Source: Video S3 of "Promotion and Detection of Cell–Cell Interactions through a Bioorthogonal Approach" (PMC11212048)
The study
The authors attach two small chemical groups, designed to react covalently with each other, to the surfaces of two cell types: BCN on human cancer cells and a tetrazine-caged BODIPY dye on mouse macrophages. They test what this does to contacts between the cells.

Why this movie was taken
It follows live cells after the two tagged types were mixed. A431 human squamous carcinoma cells (CellTracker Red CMTPX, red) carry BCN; RAW 264.7 mouse macrophages (CellTrace Violet, blue) carry the tetrazine dye. The macrophages were not pre-activated with LPS. After mixing, cells were kept in culture medium for 12 h so that they attached to the dish, then filmed by confocal microscopy for 12 h. The frames appear to be one merged panel of red, blue and transmitted light; pink or purple means red and blue overlap. The frame interval is not stated and no clock is printed. Scale bar 50 µm. No untagged control is shown.

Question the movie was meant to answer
Do the tagged macrophages take up material from the tagged cancer cells, or not, over 12 h?

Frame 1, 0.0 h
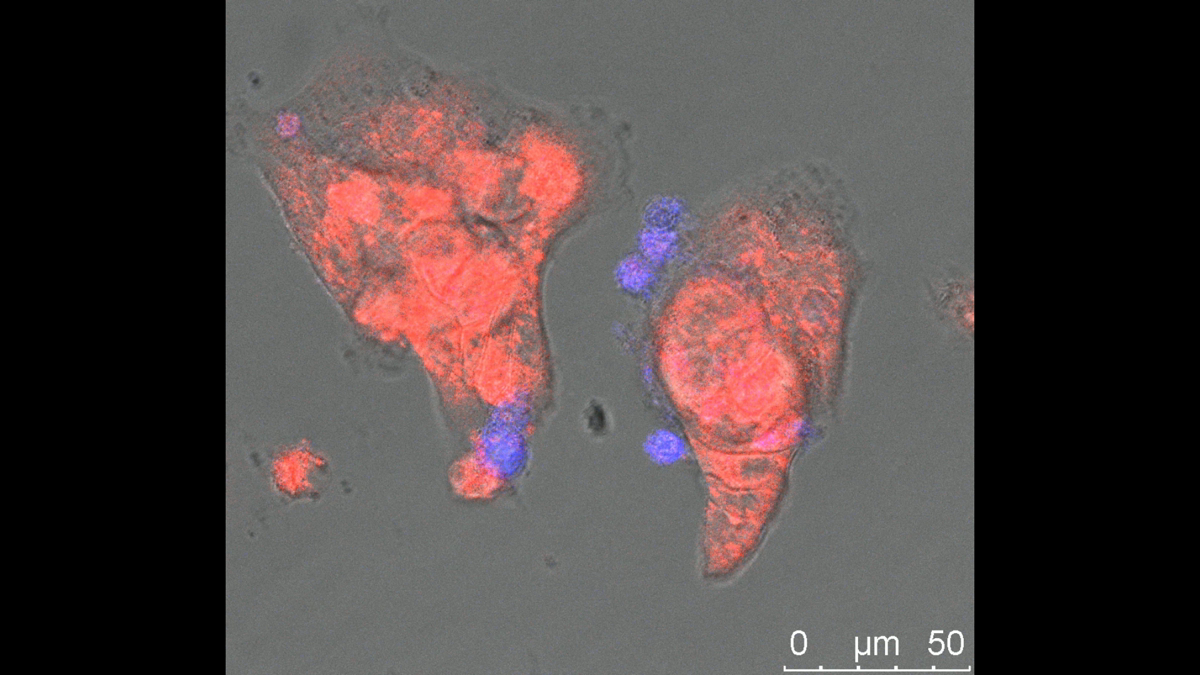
Two cell types are held together here to test whether a covalent bond between their surfaces leads one to eat the other. A431 cells are epithelial carcinoma cells that grow as cohesive islands. RAW 264.7 macrophages normally probe targets with their membrane and engulf or nibble them when uptake signals outweigh inhibitory ones. BCN and tetrazine click together irreversibly, which could prolong contact, but adhesion alone need not trigger engulfment. Both tracker dyes bind covalently to proteins inside cells, so CellTracker Red appearing within a macrophage would suggest transferred tumour material.

Twelve hours after mixing, the A431 cells have attached and spread into two islands with thin lamellae and visible cell-cell borders. The macrophages are few, mostly rounded and about 10 µm wide. Most sit against or close to an island: a short chain and a single cell flank one, and a pair touches the lower tip of the other beside a small tumour cell or fragment. Most show mainly CellTrace Violet, so they have taken up little detectable tumour material, but the pair already carries CellTracker Red specks along its rim and where it meets the small tumour cell. Any later gain must be judged against these. A small body carrying both dyes at one island's margin, fine violet granules fringing the other island and mixed patches within it could reflect earlier transfer in either direction, macrophage debris, or cells overlapping in depth. The bond itself is not visible, and without an untagged control, contact cannot be credited to it.

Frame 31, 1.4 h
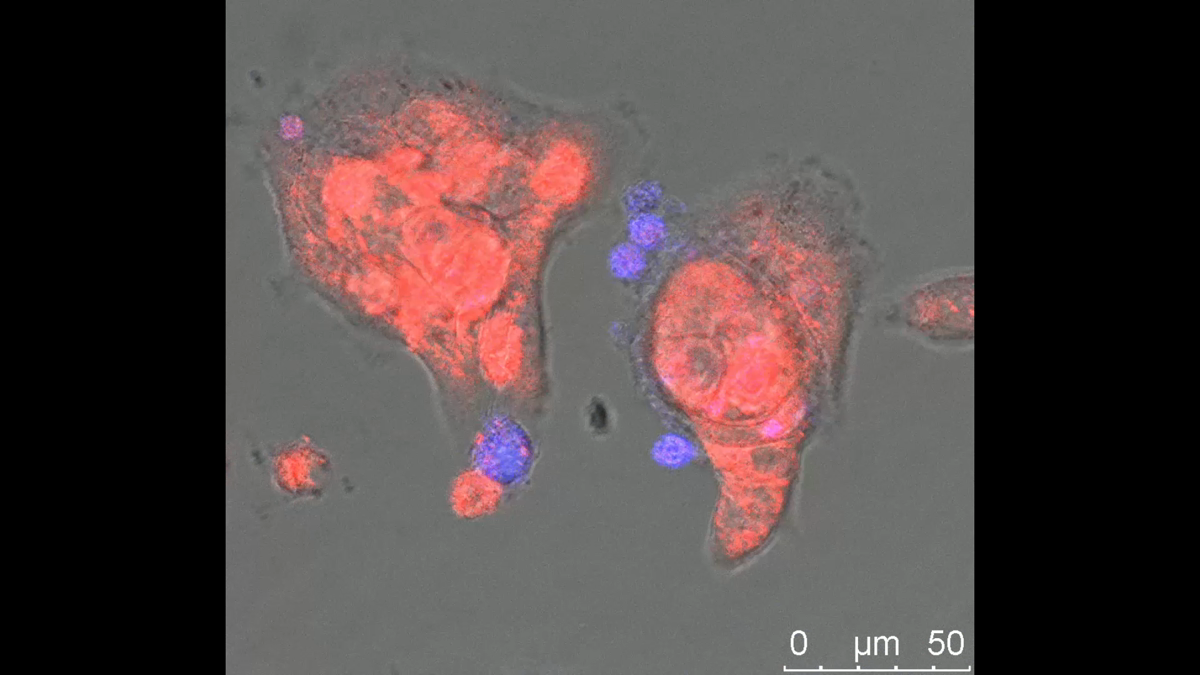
The macrophage at the tip of the first A431 island is holding on to a tumour cell without engulfing it. Within the first half hour, its two lobes, which I called a pair, draw together into one rounded body about 15 µm wide, so they were probably a single stretched cell, though two overlapping cells remain possible. It pulls away from the island's dye-filled edge but stays pressed against the small A431 cell or fragment, which remains round and roughly the same size. Firm adhesion, perhaps aided by the click bond, could explain this. CellTracker Red specks still dot the macrophage's rim, no more densely than at the start, and very few overlie its centre. They may be material nibbled before filming (trogocytosis) or debris stuck to its surface, but they show no uptake in this interval.

The other macrophages keep their places beside the second island and remain mainly CellTrace Violet. Inside that island, small double-labelled spots become more distinct, but one optical view cannot show which cell contains them. The A431 cells stay spread and keep remodelling their shapes, with no sign of whole-cell uptake.

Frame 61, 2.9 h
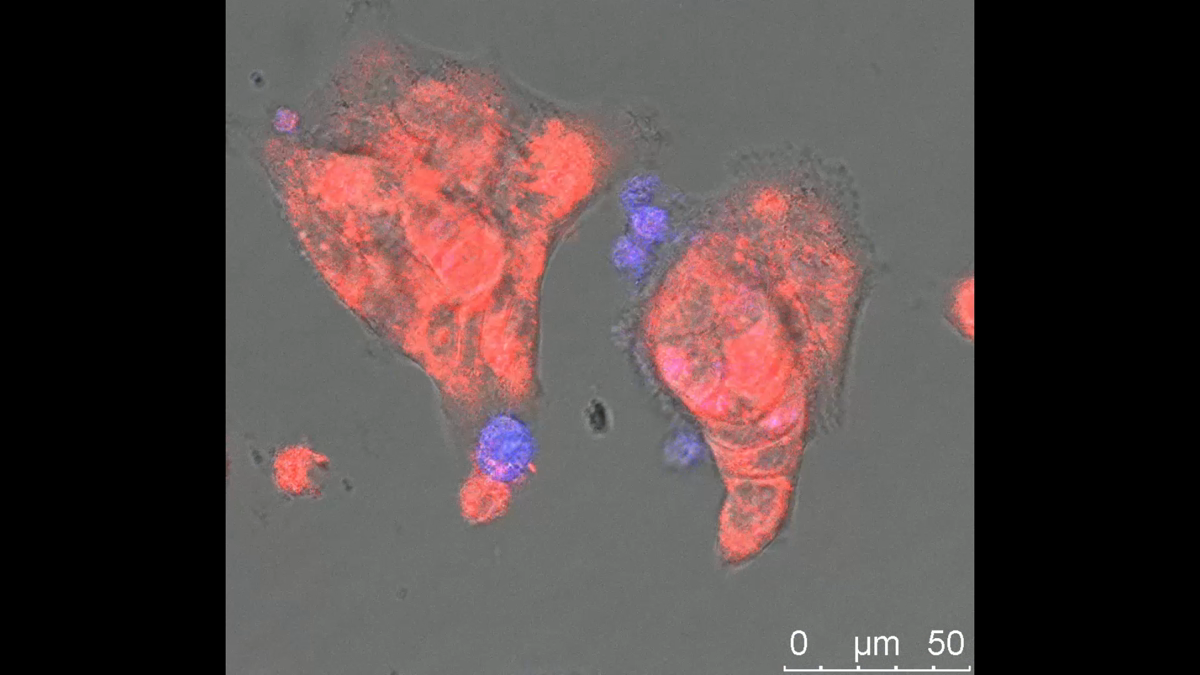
The macrophage at the tip of the first island now bridges two tumour targets without engulfing either. It stretches toward the island's tip at about 2 h, then rounds up against it by 2.9 h while keeping hold of the small A431 cell or fragment, which swings slightly but hardly shrinks. CellTracker Red specks now gather mainly where the two meet and on the macrophage's flank, while its interior stays mostly CellTrace Violet. This fits membrane pulled or nibbled at the contact, or debris stuck to the surface, better than bulk uptake.

The chain of macrophages stays beside the second island, and the lone one below dims late, probably by shifting out of focus. The double-labelled spots inside that island become more diffuse patches, still unassigned to either cell.

The A431 cells keep spreading and shifting within their islands, so they look viable. The stray A431 cell at the field's edge leaves view by 1.9 h; a rounded, brighter cell appears there by 2.6 h, perhaps the same one retracted or entering mitosis.

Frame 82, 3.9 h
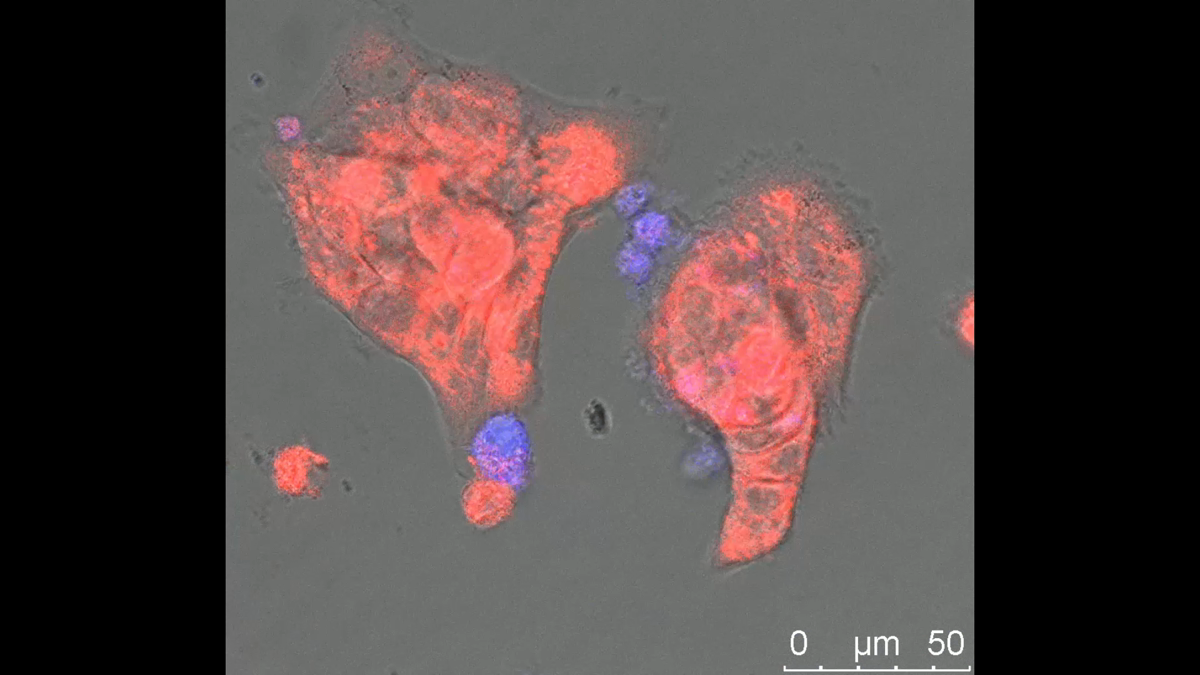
The macrophage at the tip of the first island becomes polarised, and its contact with the small A431 cell now looks more like nibbling. By 3.3 h it has lengthened between its two targets. One half, against the island, is a smooth CellTrace Violet body, probably around the nucleus. The other, facing the small A431 cell, is granular and dotted with CellTracker Red specks. These specks now spread through that half instead of lining the contact, as expected if pieces of tumour cell were drawn into endosomes, though one optical plane cannot exclude specks stuck on its surface. The small A431 cell stays round and similar in size, so any uptake is partial.

The macrophage chain now nearly spans the gap between islands, mainly because an A431 cell at the first island's corner advances to its outermost member. These macrophages remain rounded and mostly violet, so proximity alone has not produced detectable transfer. The double-labelled patches in the second island persist without a clear owner.

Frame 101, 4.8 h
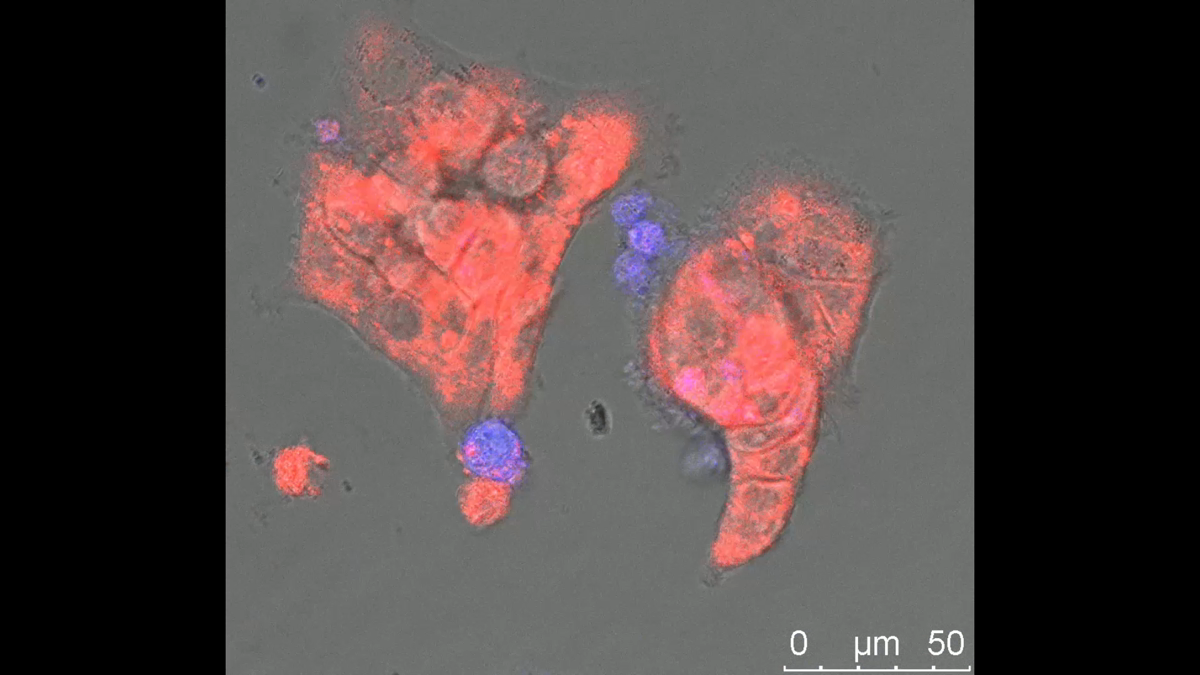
An A431 cell inside the first island is probably entering mitosis. Between 3.9 and 4.3 h it changes from a flat, hard-to-outline cell into a smooth sphere about 17 µm wide, and it stays round through 4.8 h. Epithelial cells typically round this way as cortical tension and internal pressure rise. I see no separated chromosomes or cleavage furrow, so early death or detachment remains possible, but it is not blebbing and no macrophage touches it.

The macrophage at that island's tip contracts from its two-part form into a compact body, still holding the small A431 cell, whose size barely changes. Its CellTracker Red specks now lie mostly at its periphery, which weakens my reading of internalised cargo and leaves surface-bound pieces equally plausible.

The double-labelled body at the island's margin moves inward as the neighbouring A431 edge retracts, suggesting attachment to it. Deeper in the same island, a faint double-labelled streak appears along a cell border by 4.8 h, its origin unknown. The macrophage chain remains violet. The second island's double-labelled patches sharpen into compact bodies, smaller than whole macrophages, but their owner remains unclear.

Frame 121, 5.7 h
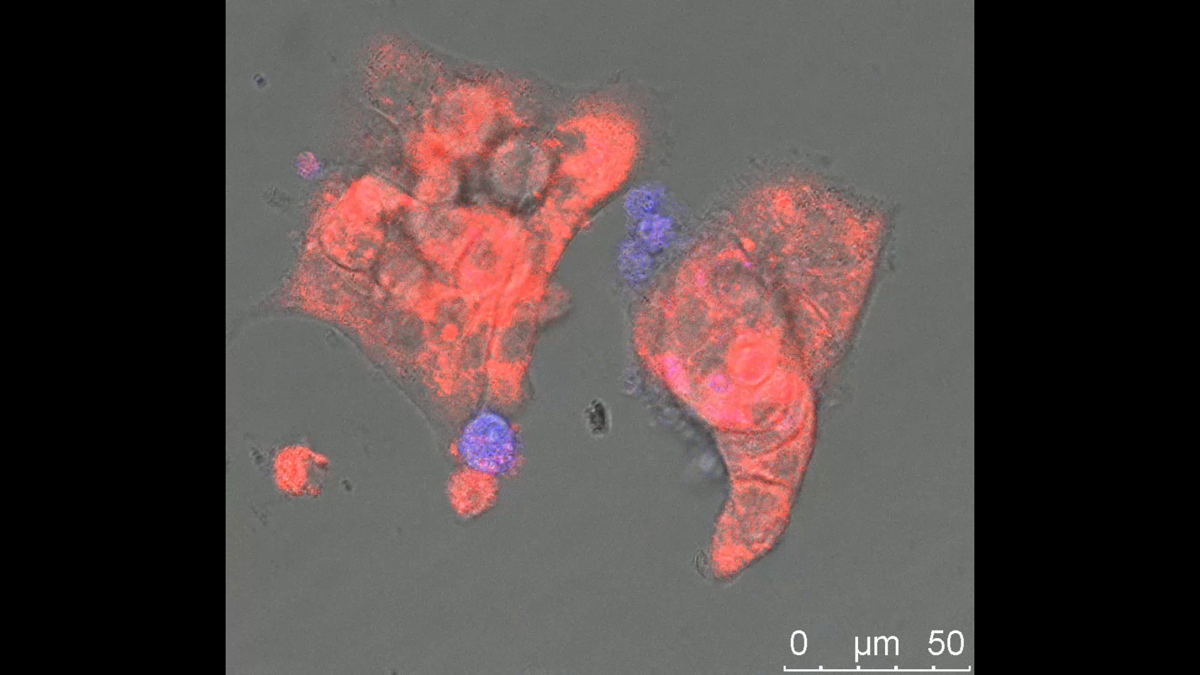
The rounded A431 cell in the first island is still a smooth sphere at 5.7 h, at least 1.4 h after rounding, with no furrow or daughters. Mitosis remains likely, because A431 cells can stay round that long, but a delayed mitosis or loss of adhesion is now also plausible. Its neighbours keep remodelling: from 5.4 h one pushes a small, dye-poor protrusion into the gap, and another extends a corner outward.

The macrophage at the tip rounds up by 5.4 h, drawing in its speckled lobe. The small A431 cell moves with it, so the adhesion bears load, yet stays nearly the same size. CellTracker Red specks again dot the macrophage's outer half, still consistent with nibbled or surface-bound material.

The second island spreads toward the macrophage chain, which stays violet. Inside, one double-labelled body now has a brighter rim, perhaps a vesicle or an enclosed cell fragment. The marginal double-labelled body shifts about 10 µm along the first island, so its attachment is less fixed than I suggested.

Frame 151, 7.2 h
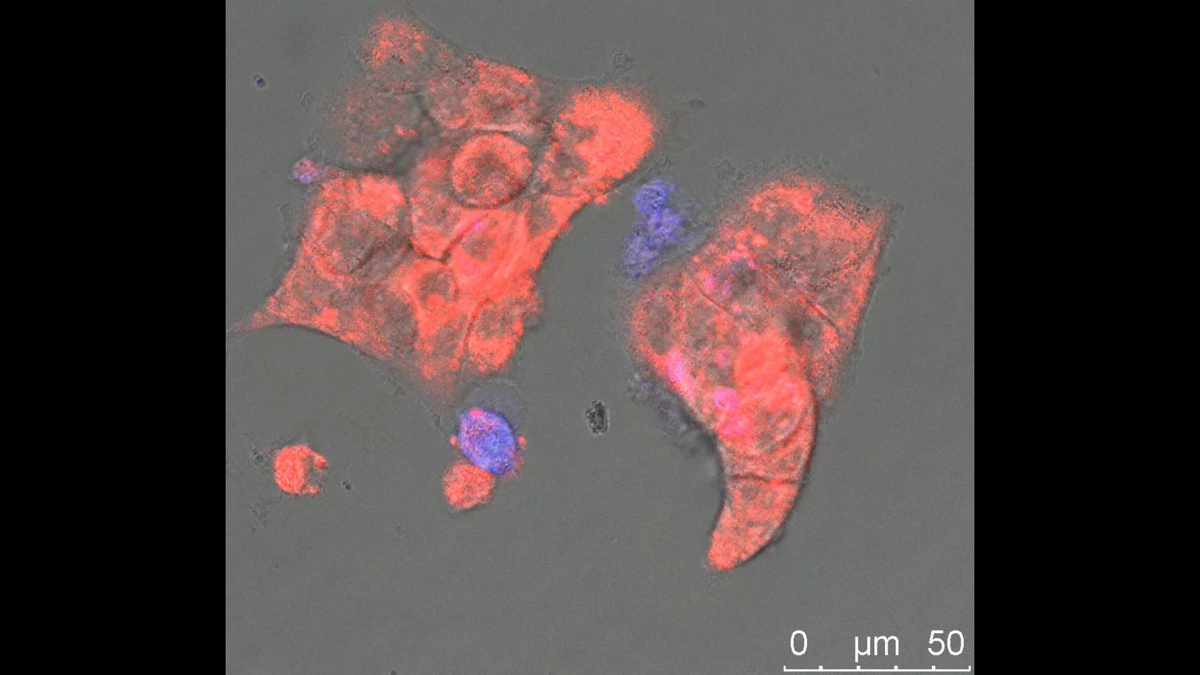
The rounded A431 cell in the first island has probably divided. Between 5.8 and 6.2 h its single 17 µm sphere gives way to two smaller, touching rounded bodies about 14 and 11 µm wide, roughly as expected if one cell's volume were shared. They flatten and are hard to trace by 6.8 h. This supports mitosis over death or detachment, though I see no chromosomes. The larger ring-like cell there at 7.2 h could be a re-spreading daughter or a neighbour brought into view by a focus shift.

The first island's tip retracts by 7.2 h, opening a gap to its macrophage. A thin, dye-poor rounded veil occupies that gap, probably a macrophage lamella or bleb. The macrophage becomes oval and keeps hold of the small A431 cell, still similar in size. Its CellTracker Red specks are almost confined to the rim at 6.8 h, but by 7.2 h they overlie its centre as densely as its edge. This could be material moving inward or specks lying above or below, so firm adhesion is still clearer than uptake.

The second island's double-labelled bodies brighten, and the double-labelled streak along a cell border in the first, until now faint, becomes clear. Violet material therefore seems to lie among or within tumour cells; transfer direction remains unresolved. The macrophage chain stays violet.

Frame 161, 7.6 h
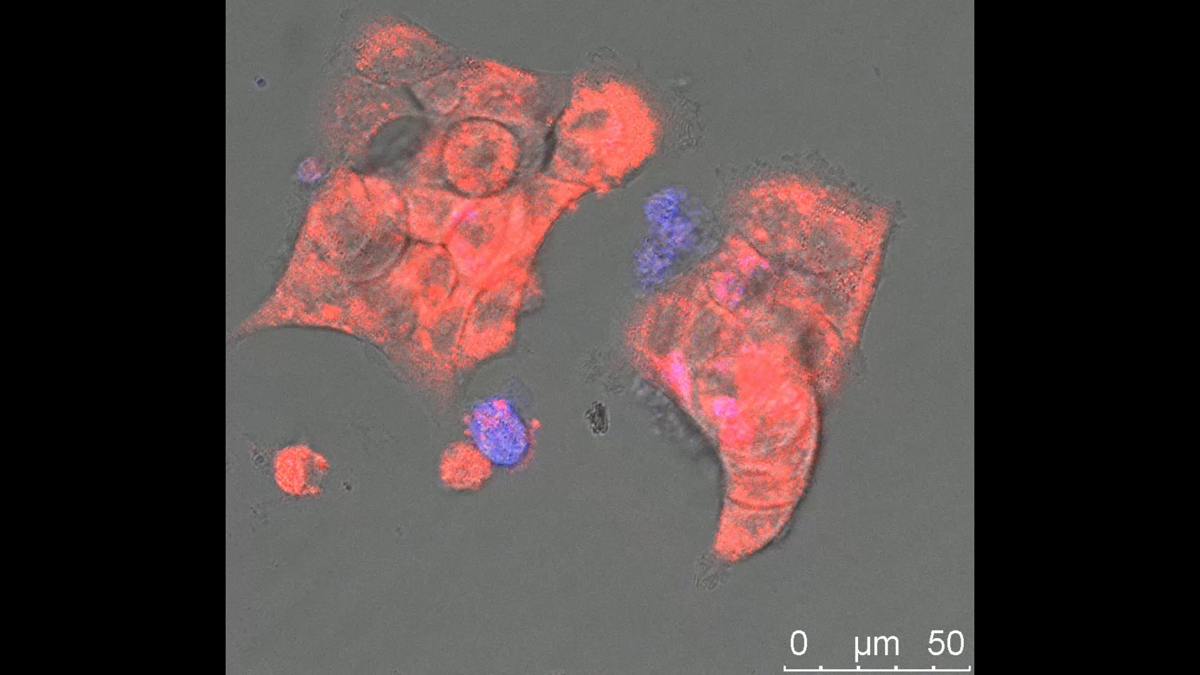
The macrophage at the first island's tip keeps its grip on the small A431 cell but still does not engulf it. The two move together, and the tumour cell stays round and about the same size. CellTracker Red specks now overlie more of the macrophage's island-facing half as well as its rim. This modestly favours nibbled material inside it, though specks on the surface above or below would look the same. Its thin veil shrinks to a faint violet-speckled fringe, fitting a retracting lamella or bleb, while the island's edge shows a smooth, dye-poor border nearby.

In the first island, the ring-like A431 cell is now sharply rounded, about 20 µm wide. That makes a re-spreading daughter less likely and a second cell rounding, perhaps for mitosis, more likely. A dark, dye-poor oval beside it could be a fluid-filled space or vacuole; sharper focus may be exposing both.

The second island's tail retracts slightly, leaving faint material behind. Its upper double-labelled patch resolves into a cluster of violet and double-labelled bodies, still without a clear owner. The macrophage chain stays violet.

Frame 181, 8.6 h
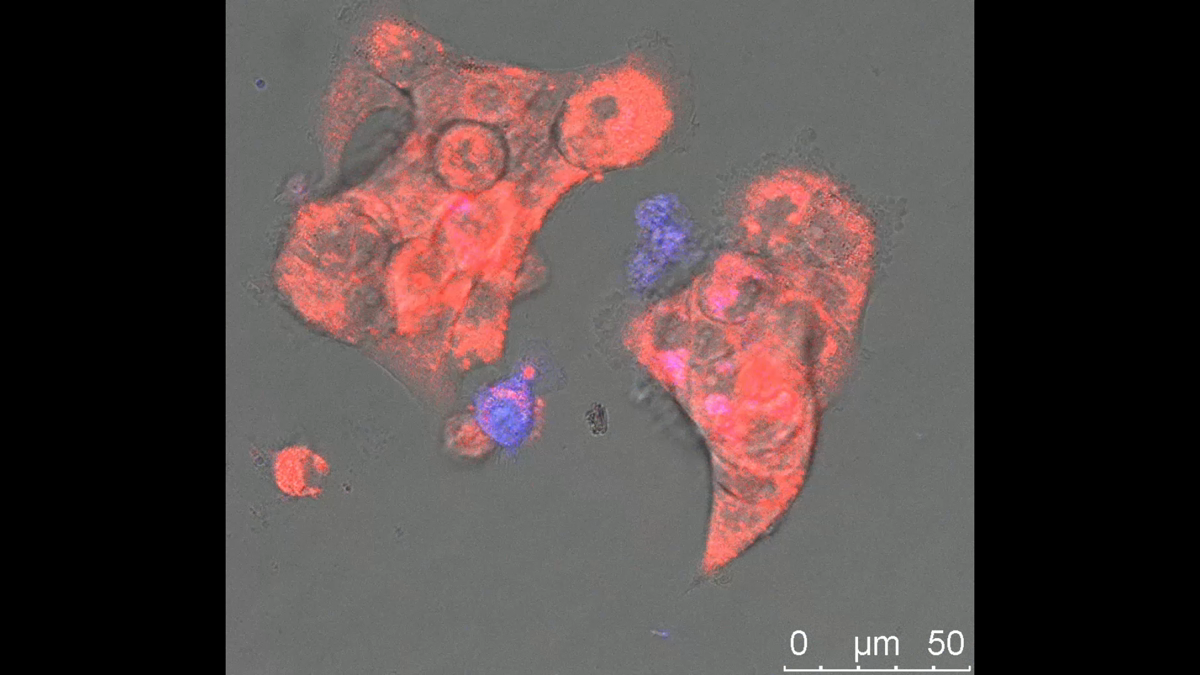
The macrophage at the first island's tip now crawls toward the island while holding what looks like tumour material. Between 7.7 and 8.6 h it advances about 6 µm, leaving fine parallel retraction fibres behind it from 8.2 h, so it is spread on the dish and moving under its own traction. By 8.6 h it extends a process past the island's tip, with a CellTracker Red bead on or inside it. Finer specks curve around a smooth CellTrace Violet centre, probably the nucleus, as endosomes would; specks lying on the surface above or below remain possible. The small A431 cell is dragged along, but its dye-bright area falls by more than half and becomes patchy, and it lies partly behind the macrophage. It may be losing material or dying, or leaving focus, but it has not been engulfed.

The first island's long tail retracts between 7.8 and 8.3 h, and its corner A431 cell rounds up. The ring-like cell stays round without dividing. The dark oval beside it now reaches the margin, so an intercellular gap fits better than the vacuole I suggested.

In the second island, a clear rounded outline now surrounds the upper double-labelled cluster and a dye-poor cavity, suggesting one cell holds it, though its identity is unclear. The macrophage chain stays violet.

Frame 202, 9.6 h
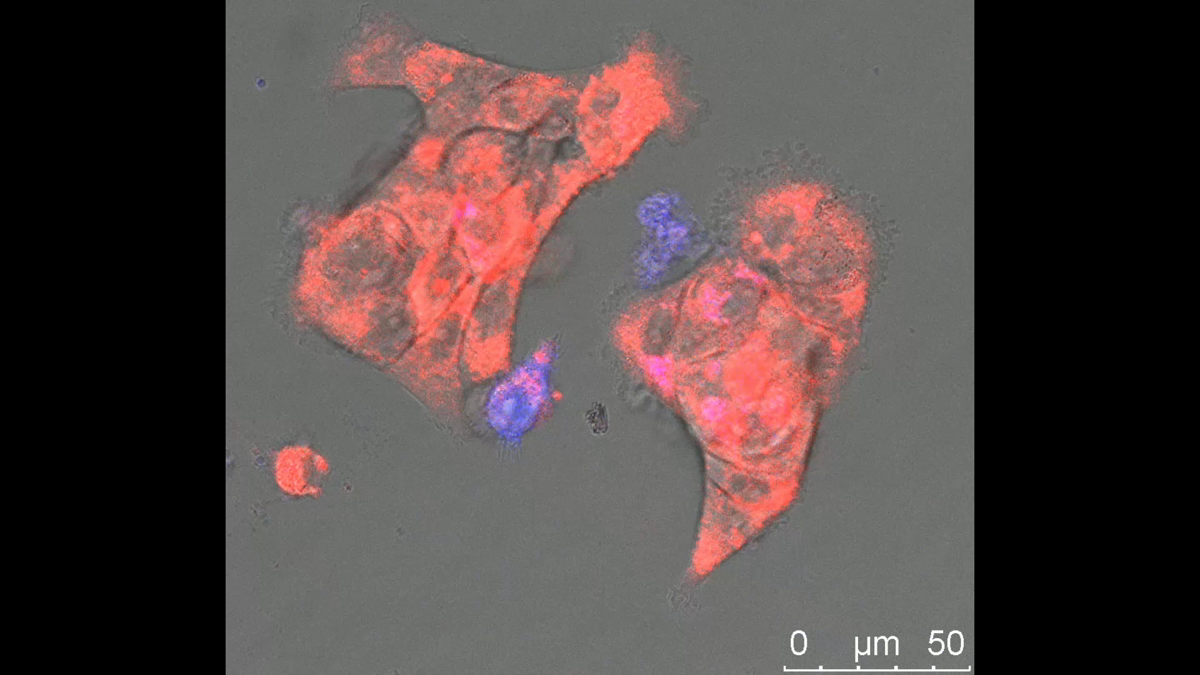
The macrophage at the first island's tip now looks more like a cell that has taken in tumour pieces. By 9.1 h it has polarised away from the small A431 cell, and by 9.6 h CellTracker Red granules crowd the half between its smooth violet centre and its leading process, a common place for endosomes. Meanwhile the small A431 cell fades to a grey, dye-poor body still beside it. Nibbling may have removed dye, but the A431 cell could also have lysed or left focus; it was not visibly swallowed whole, and granules on the macrophage's surface remain possible.

The ring-like A431 cell in the first island flattens from 9.1 h and rejoins its neighbours without a visible furrow, so it probably re-spread, though an out-of-plane division could be missed. The corner A431 cell also spreads again. The strand closing the dark oval thins and retracts, opening it to the medium and confirming an intercellular gap.

In the second island, double-labelled material extends along a border beside the upper cluster. The macrophage chain stays violet.

